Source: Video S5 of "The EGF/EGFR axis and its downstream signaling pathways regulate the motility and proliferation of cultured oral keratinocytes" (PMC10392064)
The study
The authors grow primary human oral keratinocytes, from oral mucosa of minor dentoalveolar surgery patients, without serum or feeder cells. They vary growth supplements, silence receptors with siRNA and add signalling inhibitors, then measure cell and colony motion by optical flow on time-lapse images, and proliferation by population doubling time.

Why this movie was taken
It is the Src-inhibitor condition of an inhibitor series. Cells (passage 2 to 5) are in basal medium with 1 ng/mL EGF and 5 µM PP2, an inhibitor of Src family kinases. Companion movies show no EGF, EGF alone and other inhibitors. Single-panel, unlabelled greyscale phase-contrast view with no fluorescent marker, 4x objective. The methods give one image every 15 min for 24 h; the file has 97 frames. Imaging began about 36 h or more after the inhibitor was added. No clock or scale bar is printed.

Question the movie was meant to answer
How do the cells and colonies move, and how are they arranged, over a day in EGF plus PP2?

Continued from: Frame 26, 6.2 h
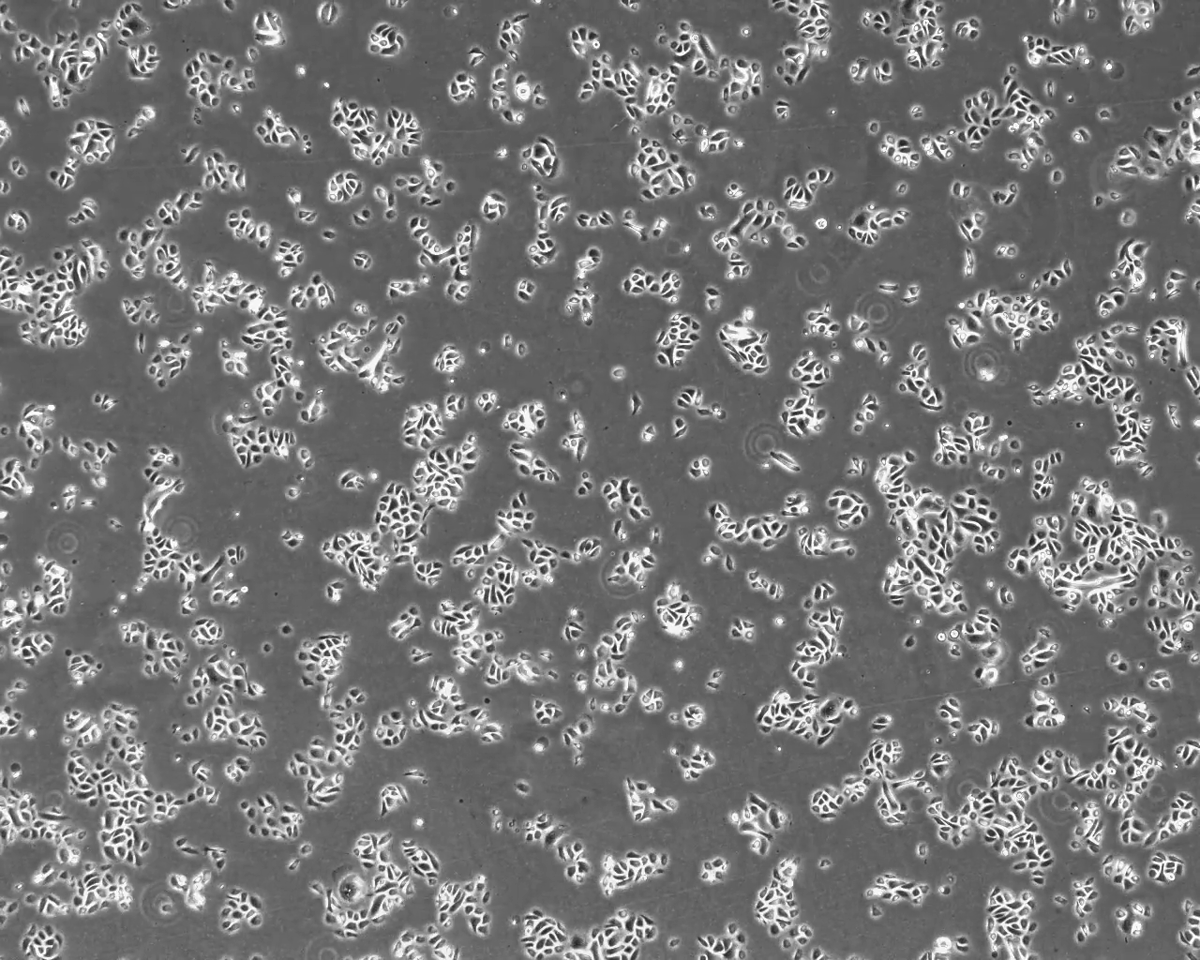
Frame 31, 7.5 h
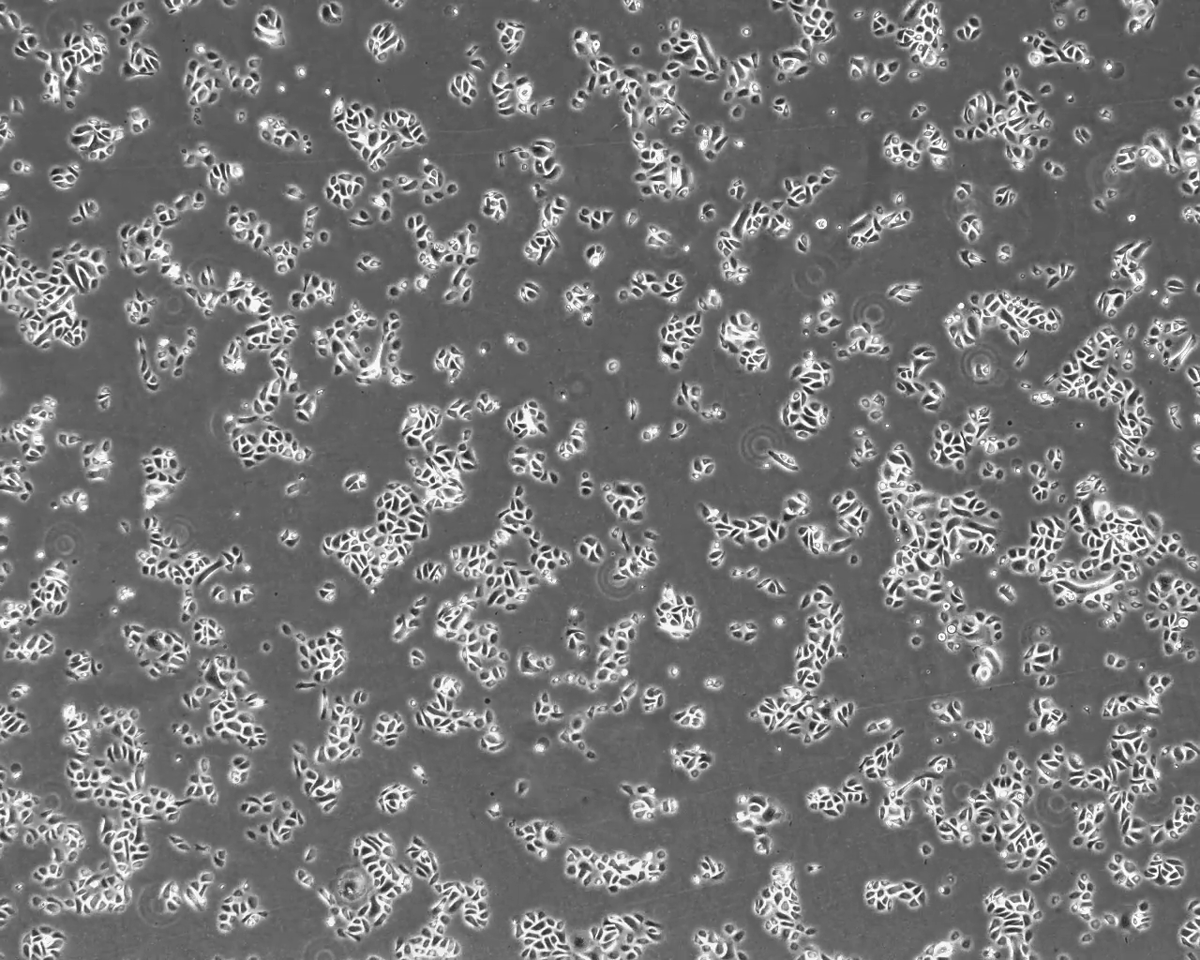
The keratinocytes keep re-forming links that had failed, so separation still does not make an island independent. The column right of centre, which had parted from the island below, rejoins it by about 7 h. Near the top centre, the rosette that had lost its bridge by 3.0 h is linked again to its upper neighbour by a chain of small cells. Near the lower centre, two clusters fuse into one curved band, and left of centre adjoining lobes close into a broad wedge.

The opposite happens at the left: a long, stretched bridge of cells shortens and breaks near the end of the interval, leaving a compact cluster above. Its rear or junctional attachments probably yielded to actomyosin tension. Near the right edge, long cells shorten while the triangular island below opens into flatter-looking polygonal cells, so spreading and contraction occur side by side. EGF plus PP2 still permits both; the cells show no common direction.

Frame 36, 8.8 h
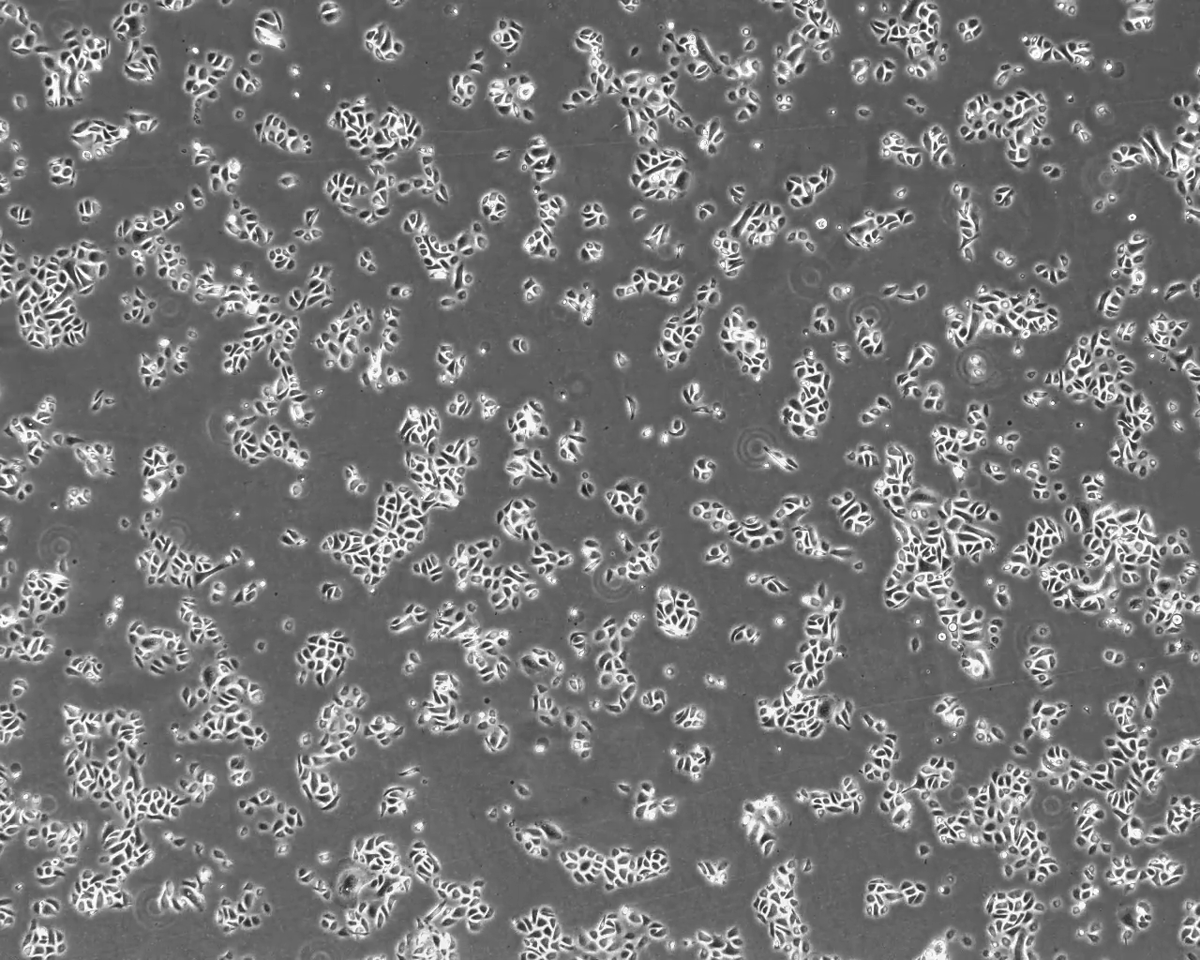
The keratinocytes keep re-using old partners, but they are now doing so more slowly: their steps are about a quarter shorter than in the first three hours. The large island right of centre sends its lower cells down as a narrowing tail, which reaches the long-celled group by about 8.2 h and re-forms the strand that looked severed at 6.2 h. Above it, two stacked clusters close into one smooth column by about 8 h, and small groups farther up line up into a chain.

Separation continues elsewhere. Near the top centre, the rosette loses its upper link by about 8.2 h and rounds up, though small cells already reach back toward it at 8.8 h. Left of centre, an island opens into two groups as its bright, stretched cell shortens, probably pulling on junctions that then yield. Below, another island draws in its stragglers and becomes nearly round.

Because most islands stay put while their edges rearrange, neighbours probably reconnect simply because they remain within crawling range. The slowing appears in sparse and crowded patches alike, so crowding alone does not explain it; accumulating inhibitor effect or stronger adhesion could. There is still no common direction.

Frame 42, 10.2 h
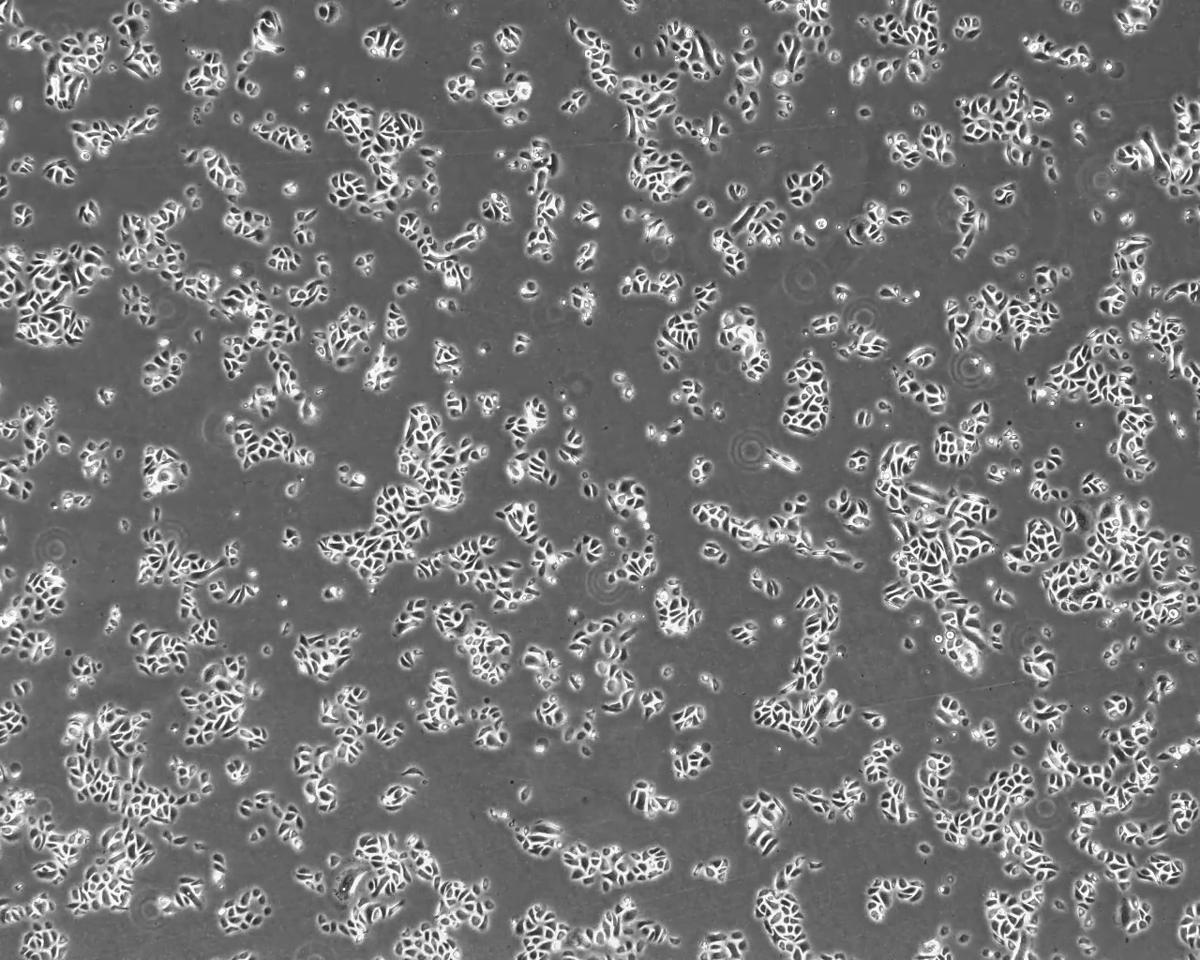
The keratinocytes show again that a rounded island is not an end state. Two nearly circular islands, the one below the left-of-centre wedge and another in the lower centre, lose their smooth rims and become angular as edge cells push outward. Toward the right edge, an oval island opens into a triangle of more stretched cells. Probably, rim cells resume protrusion and traction, outweighing the cortical tension that had rounded each group, without needing to detach.

Links turn over as before. The strand to the long-celled group thins and parts by about 9.5 h, little more than an hour after it re-formed, so this contact repeatedly fails. The left lobe of the large island near the right edge pulls away into its own compact cluster. Meanwhile, a curved island right of centre joins the small group beside it as one band, and two islands left of the top centre merge. With EGF plus PP2, motility remains local and undirected.

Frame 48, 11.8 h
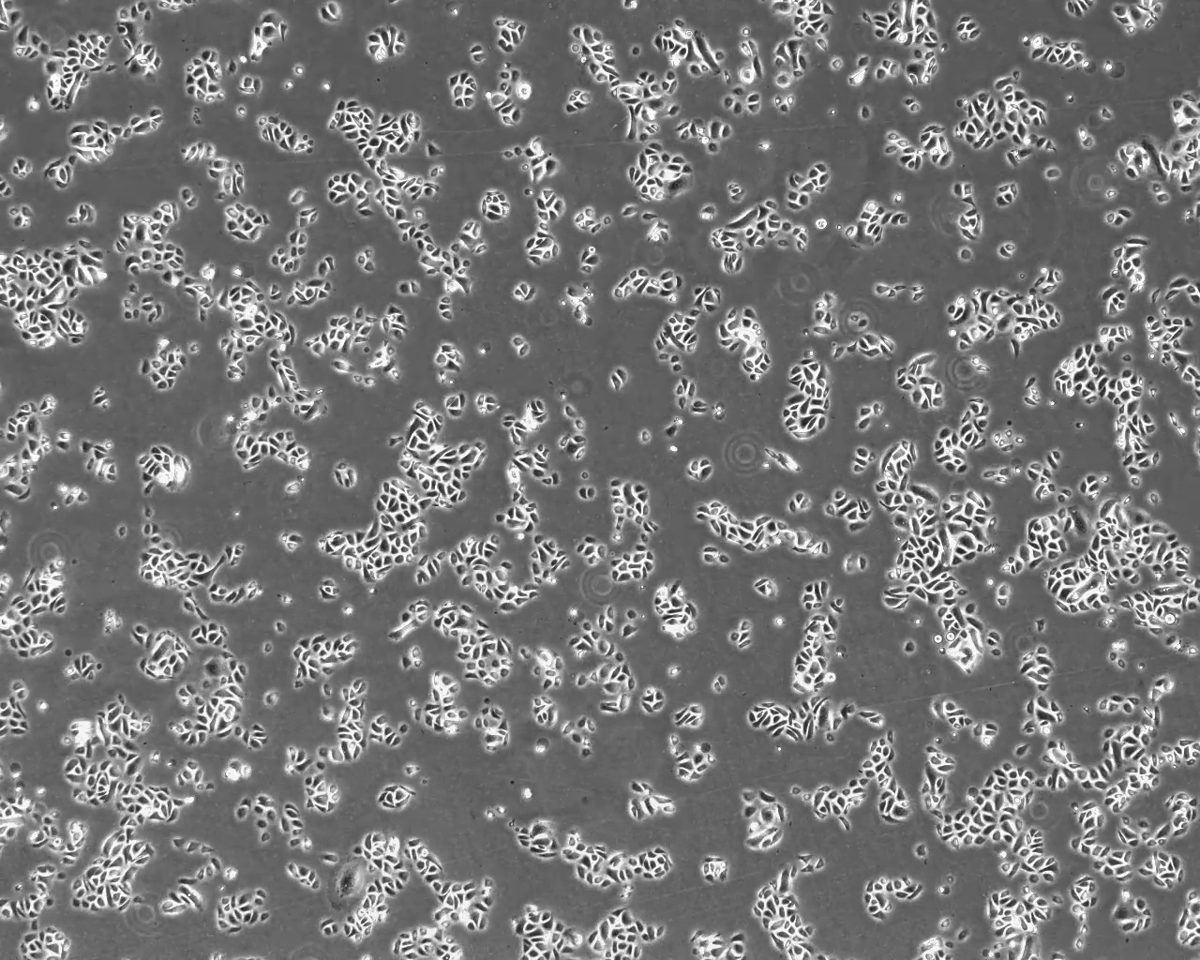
The keratinocytes keep turning over their contacts, and compaction now alternates with stretching in the same places. Near the top right, a ragged island draws its edge cells into a dense oval. In the lower left, a branched group gathers into a short column, while the compact island to its left loosens upward until its cells reach the neighbour above. The rim cells probably shift between protrusive traction and shared cortical tension, so an island's shape records the current balance.

Joining and parting both continue. Right of centre, the column that had rejoined the island below thins and separates from it by about 11.5 h, while two clusters lower down meet as a peaked arc. Upper left of centre, small groups line up into a long diagonal strand. The link to the long-celled group looks closed again, so it is weak but repeatedly rebuilt.

In a lower-left island, a large grainy cell that has sat there since the start now lies stretched into an oval with a thin, dark skirt, about five neighbour spacings long. Such spreading suggests a flattened, perhaps differentiated keratinocyte, but phase contrast alone cannot confirm this.

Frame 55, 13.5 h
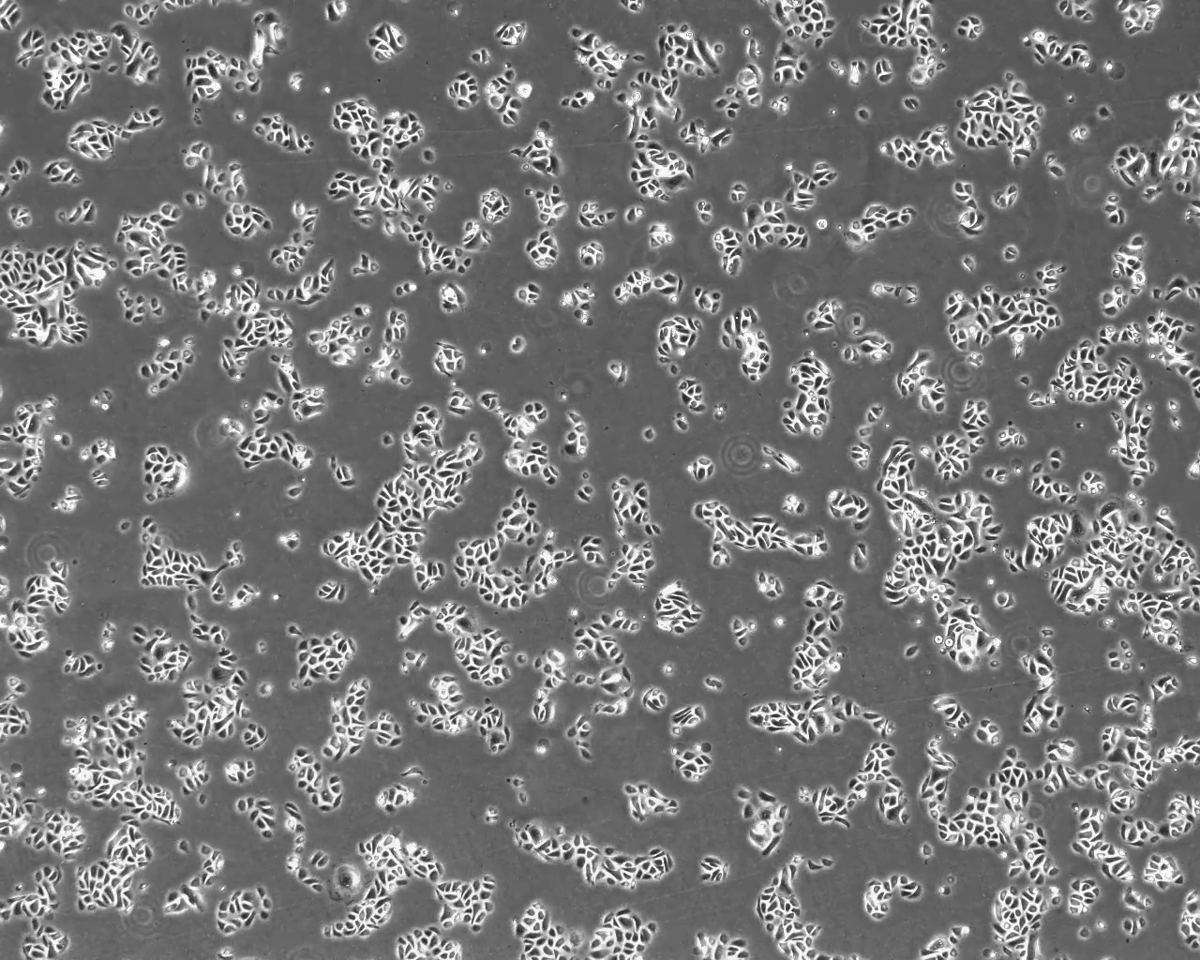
The keratinocytes keep swapping partners, so even well-populated links last only as long as their cells pull the same way. The long diagonal strand left of top centre, recently assembled, breaks at its lower end, while its upper cells spread into lobes and stay tied to the middle group by a thin file. Right of top centre, a peaked island sheds its left-hand cells while the remainder reaches the small group above. Just below centre, an arc-shaped island meets neighbouring clusters, making a nearly closed ring around bare substrate. Probably, cells crawl along existing contacts and the free edge without yet pulling the ring shut.

Near the right edge, the top of a branched island closes ranks into a wedge, and the weak link to the long-celled group thins again. The large grainy cell in the lower-left island draws in its domed centre and rounds up with a bright rim, while its thin skirt still reaches onto the substrate. It is therefore contracting but attached, although dying is not excluded. Across the field the cells now take steps about two fifths shorter than in the first three hours, still with no shared direction.

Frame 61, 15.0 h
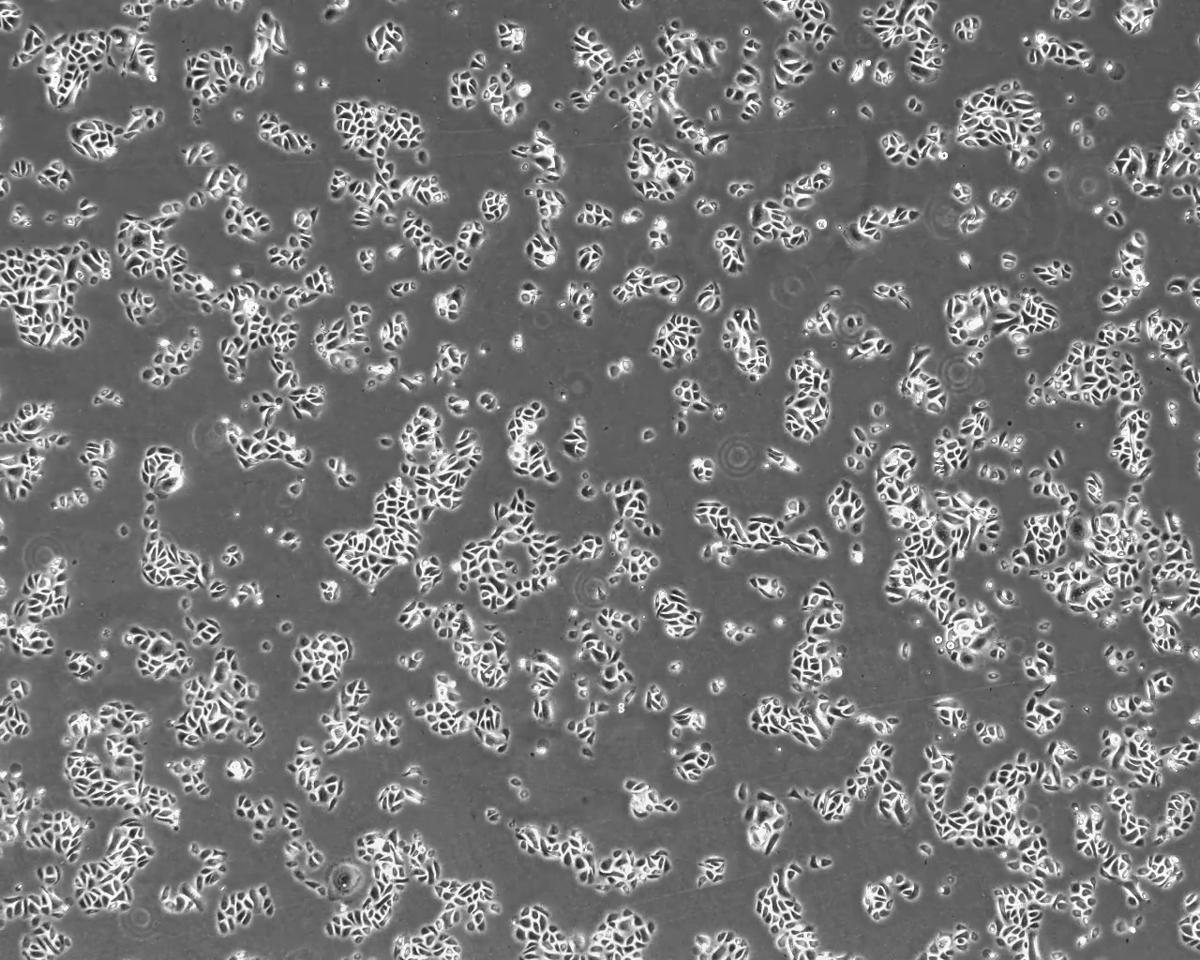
The keratinocytes are consolidating several contacts while opening others, so cohesion and crawling still compete under EGF plus PP2. The large island right of centre sends more cells into its lower tail, and by about 14.2 h the weak link to the long-celled group is a broader bridge that holds to 15 h. Several cells abreast probably share the tension that broke the earlier thin strand.

At the left, the triangular island draws in its stretched right-hand tip while small cells line up above it, nearly reaching the rounded island there. The ring below centre looks more complete and gains the neighbour on its right, but bare substrate remains inside. In the lower left, another island opens around a similar gap, so cells crawling apart can create holes as readily as encircle them.

Near the right edge, the long bright cells again shorten among rearranging neighbours. The dark oval body persists without visible breakup, leaving its identity unresolved. I see no common direction.

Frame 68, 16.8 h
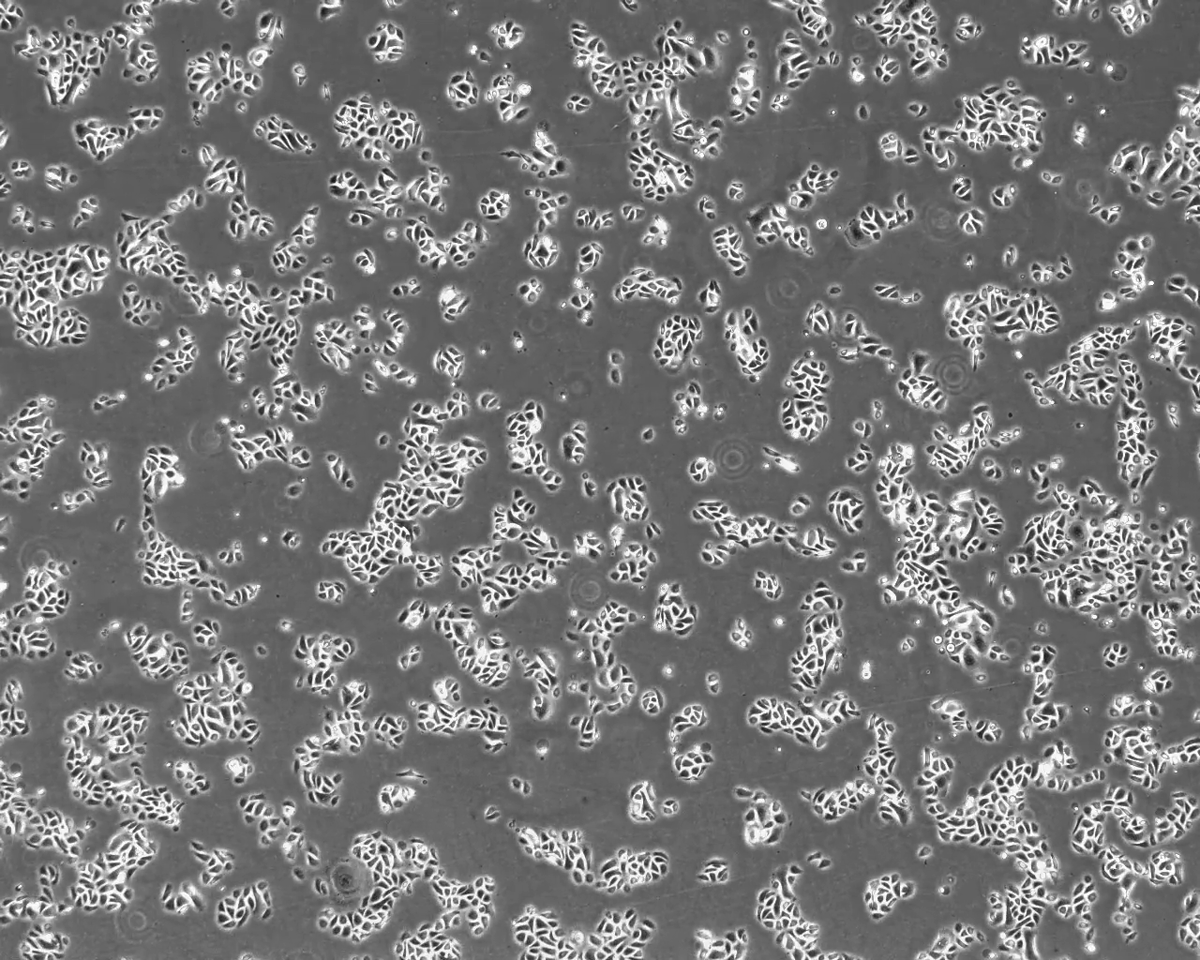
The keratinocytes are strengthening several links, apparently where whole groups of cells, not single files, meet. Near the right edge, a slender column stretches upward and by 16.8 h is continuous with the right side of the triangular island above. Right of centre, two stacked clusters close into one oval by about 16 h and remain joined. The bridge to the long-celled group also persists, and that once-rounded group elongates into the strand's tail. Broader contacts probably spread tension over more cadherin junctions, so crawling cells break them less readily, although single-file links can form too: at the left, small cells now connect the triangular island to the rounded one above.

The ring below centre narrows its gap as its cells crowd inward, which weakens my remark that it was not being pulled shut. Elsewhere, the rounded island below the wedge turns ragged, and the long bright cells of the large right-hand island give way to a mosaic of compact, polygonal ones. Cells still move without a common direction under PP2.

